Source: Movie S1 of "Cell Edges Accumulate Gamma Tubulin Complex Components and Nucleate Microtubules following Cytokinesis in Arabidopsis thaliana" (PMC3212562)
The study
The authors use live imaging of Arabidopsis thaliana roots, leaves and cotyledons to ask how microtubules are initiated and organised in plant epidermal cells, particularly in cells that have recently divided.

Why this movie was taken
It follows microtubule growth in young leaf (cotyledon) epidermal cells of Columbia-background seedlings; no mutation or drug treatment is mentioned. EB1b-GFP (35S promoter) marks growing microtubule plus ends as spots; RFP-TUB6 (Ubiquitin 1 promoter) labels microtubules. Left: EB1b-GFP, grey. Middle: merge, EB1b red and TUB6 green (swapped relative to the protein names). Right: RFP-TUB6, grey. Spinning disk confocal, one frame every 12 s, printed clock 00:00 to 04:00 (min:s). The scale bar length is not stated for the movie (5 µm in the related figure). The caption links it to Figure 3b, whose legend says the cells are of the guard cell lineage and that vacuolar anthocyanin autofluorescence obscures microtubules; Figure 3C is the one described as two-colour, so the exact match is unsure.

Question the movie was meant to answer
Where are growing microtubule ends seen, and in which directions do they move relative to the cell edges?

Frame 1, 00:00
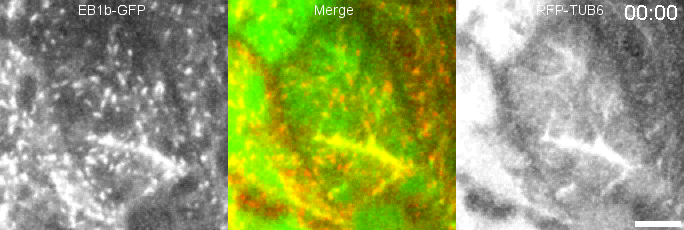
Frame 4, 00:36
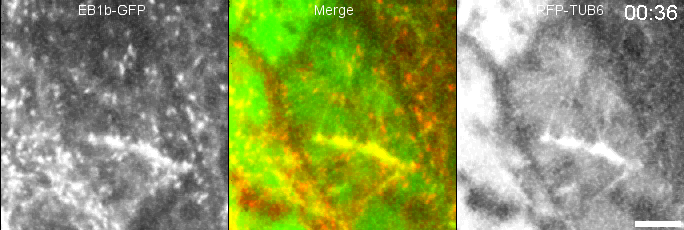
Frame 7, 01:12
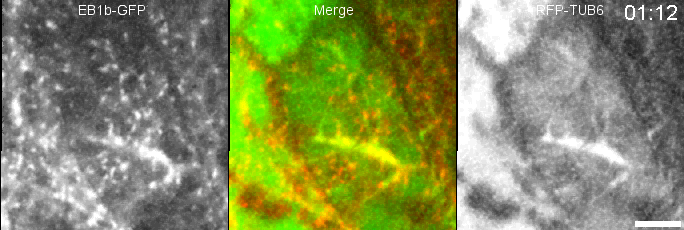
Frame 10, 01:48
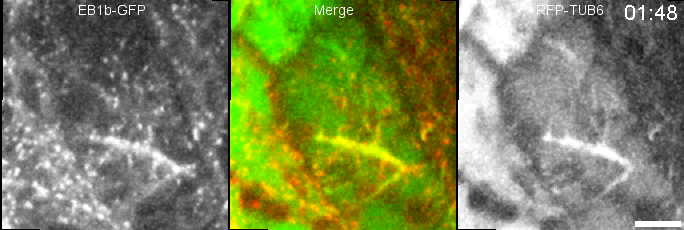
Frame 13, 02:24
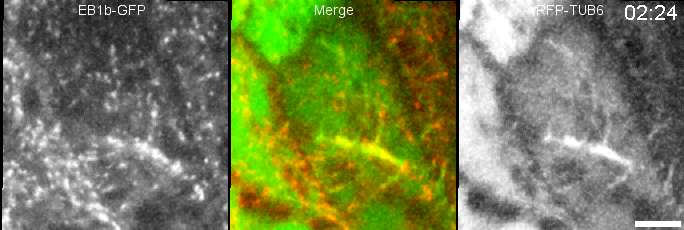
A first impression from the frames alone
One place on the edge repeatedly sends out microtubules. TUB6 spurs stand at mid-band at the start. A lasting strand is present there from about 01:24 to 02:36, EB1b collects at its base at 02:48-03:00, and a new spur appears at 03:48 after the strand has faded. Return to nearly the same place suggests a lasting launch site, such as a retained nucleation complex. Rescue of shortened microtubules or growth along a remnant bundle would look the same at 12 s intervals. The frames show recurrence; the cause is inference.

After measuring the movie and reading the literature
A lasting microtubule foot on a new wall
In one young leaf cell, one spot on the edge of a newly formed wall carries a short microtubule bundle in all 21 frames (four minutes), and a longer strand above it comes and goes; the paper already says growing ends emerge from such distinct spots, and this movie cannot show that the spot launches new microtubules again and again.

The tests that would settle the cause, a gamma-tubulin marker in this cell and imaging every 1-2 s, cannot be run here. The direction test that could be run did not show outward growth at this site, and is weak.

After a plant cell divides, microtubules spread from the outer edge of its new wall. The first reader proposed that one mid-edge spot repeatedly launches them.

The place is real in this one cell. After registration and straightening, a TUB6 foot stands at the site in every frame: it beats all six other stretches of edge in 21 of 21 frames when it must exceed both flanks. A longer strand above it is clear in frames 9-16 (01:36 to 03:00), absent in frames 17-19, and marginally back in frames 20-21, where another stretch scores equally high once. With the spurs in frames 1-2 that makes at most three episodes, and the first gap is not clean. The starting spurs form a V with a different lean. EB1b brightens at the base in frames 15-16, but as strongly or nearly so in several other frames, and EB1b does not single out this site: it leads in 13 of 21 frames near the band and 9 of 21 farther out. A stronger EB1b cluster lies elsewhere on the edge.

EB1b clearly moves outward on a neighbouring stretch, but no net outward motion is found at the foot. Synthetic comets of ordinary brightness were usually missed there, so direction at this site is undecided.

The best reading is a standing bundle meeting the edge, with microtubules growing and shrinking along it. That is inference; what is seen is a constant foot and a varying strand. A nucleator cluster, rescue, or arrival from the hidden wall all remain possible.

The source paper, citing this movie, already says EB1b spots emerge from distinct regions of the new edge, matching patchy GCP2, and that in Figure 3C these are where bundles cross the edge. Figure 3B appears to show this cell. All main and supplementary figures were opened; none follows one site over time. In interphase cotyledon cells only 3.4% of nucleating complexes last beyond 160 s, so a four-minute foot more likely reflects a bundle or cluster than one complex (inference). Long-lived CLASP-marked attachment points are known in root cells.

What is left as new is one foot lasting four minutes, with a possible strand return, in one cell. The other movie cannot replicate it.

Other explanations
1. Repeated new nucleation from a retained gamma-tubulin cluster (about 20%, can coexist). Needs a nucleator marker in the same cell and 1-2 s imaging; neither can be run here. For: punctate GCP2/GCP3 at new edges in other cells; at most three strand episodes over one foot. Against: no net outward EB1b motion at the site (out minus in = -0.119, shuffle p = 0.92), while s = 20-28 gives +0.34 (0 of 300 shuffles as large). That negative is weak: ten injected outward comets passed the threshold in 12% of trials at amplitude 40 and 96% at 70; real median is 49.

2. Comets arriving from the hidden wall or other cell, or rescue of shortened microtubules (about 10%). Needs depth imaging and faster frames; not excluded.

3. Mixed or inward-growing bundle. Lag-1 peak is 2-4 px inward (p = 0.003), but the stationary score is as significant and frame pair 9-10 dominates at every shift. Not established.

4. Artefact (about 5% for the foot). It survives registration and a two-sided test. The return in frames 20-21 could well be noise.

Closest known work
Nearest: PMC3212562 (source, opened). Same cell, distinct emergence sites, bundles at sites. Left over as new: only that one foot lasted 21 of 21 frames, and its outer strand possibly returned.

PMC8211667 (passages opened): cotyledon pavement cells; daughter release averages 63.8 s and 3.4% of nucleating complexes persist beyond 160 s in wild type. Differs: lattice sites in interphase cells, not new edges.

PMC5997327 (passages opened): CLASP at new edges and at long-lived endoplasmic microtubule attachment points. Differs: root cells, microtubules arriving.

PMC4203123 (passages opened): nucleation modes at the periclinal face; counts microtubules coming from cell sides; nothing on a repeated edge site in those passages.

Searches in checks gave no closer case by title and opening text.

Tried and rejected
- One-sided ridge contrast: affected by background slope at s = 14 and 70; replaced by the two-sided test, which also changed my first reading of frame 20 from no return to a marginal return.
- Lag-1 EB1b direction: finds outward motion at s = 20-28, not at the site; injected comets show it is too weak there. A first injection with regular timing failed and was replaced.
- EB1b leading TUB6 contrast: r = 0.32 at +1 frame, -0.03 reversed, 0.50 same frame; too few frames.
- Spot clustering p values assume independent spots, which frames of a standing bundle do not give.
- Movie S2 as control: wrong tissue, plane and marker.

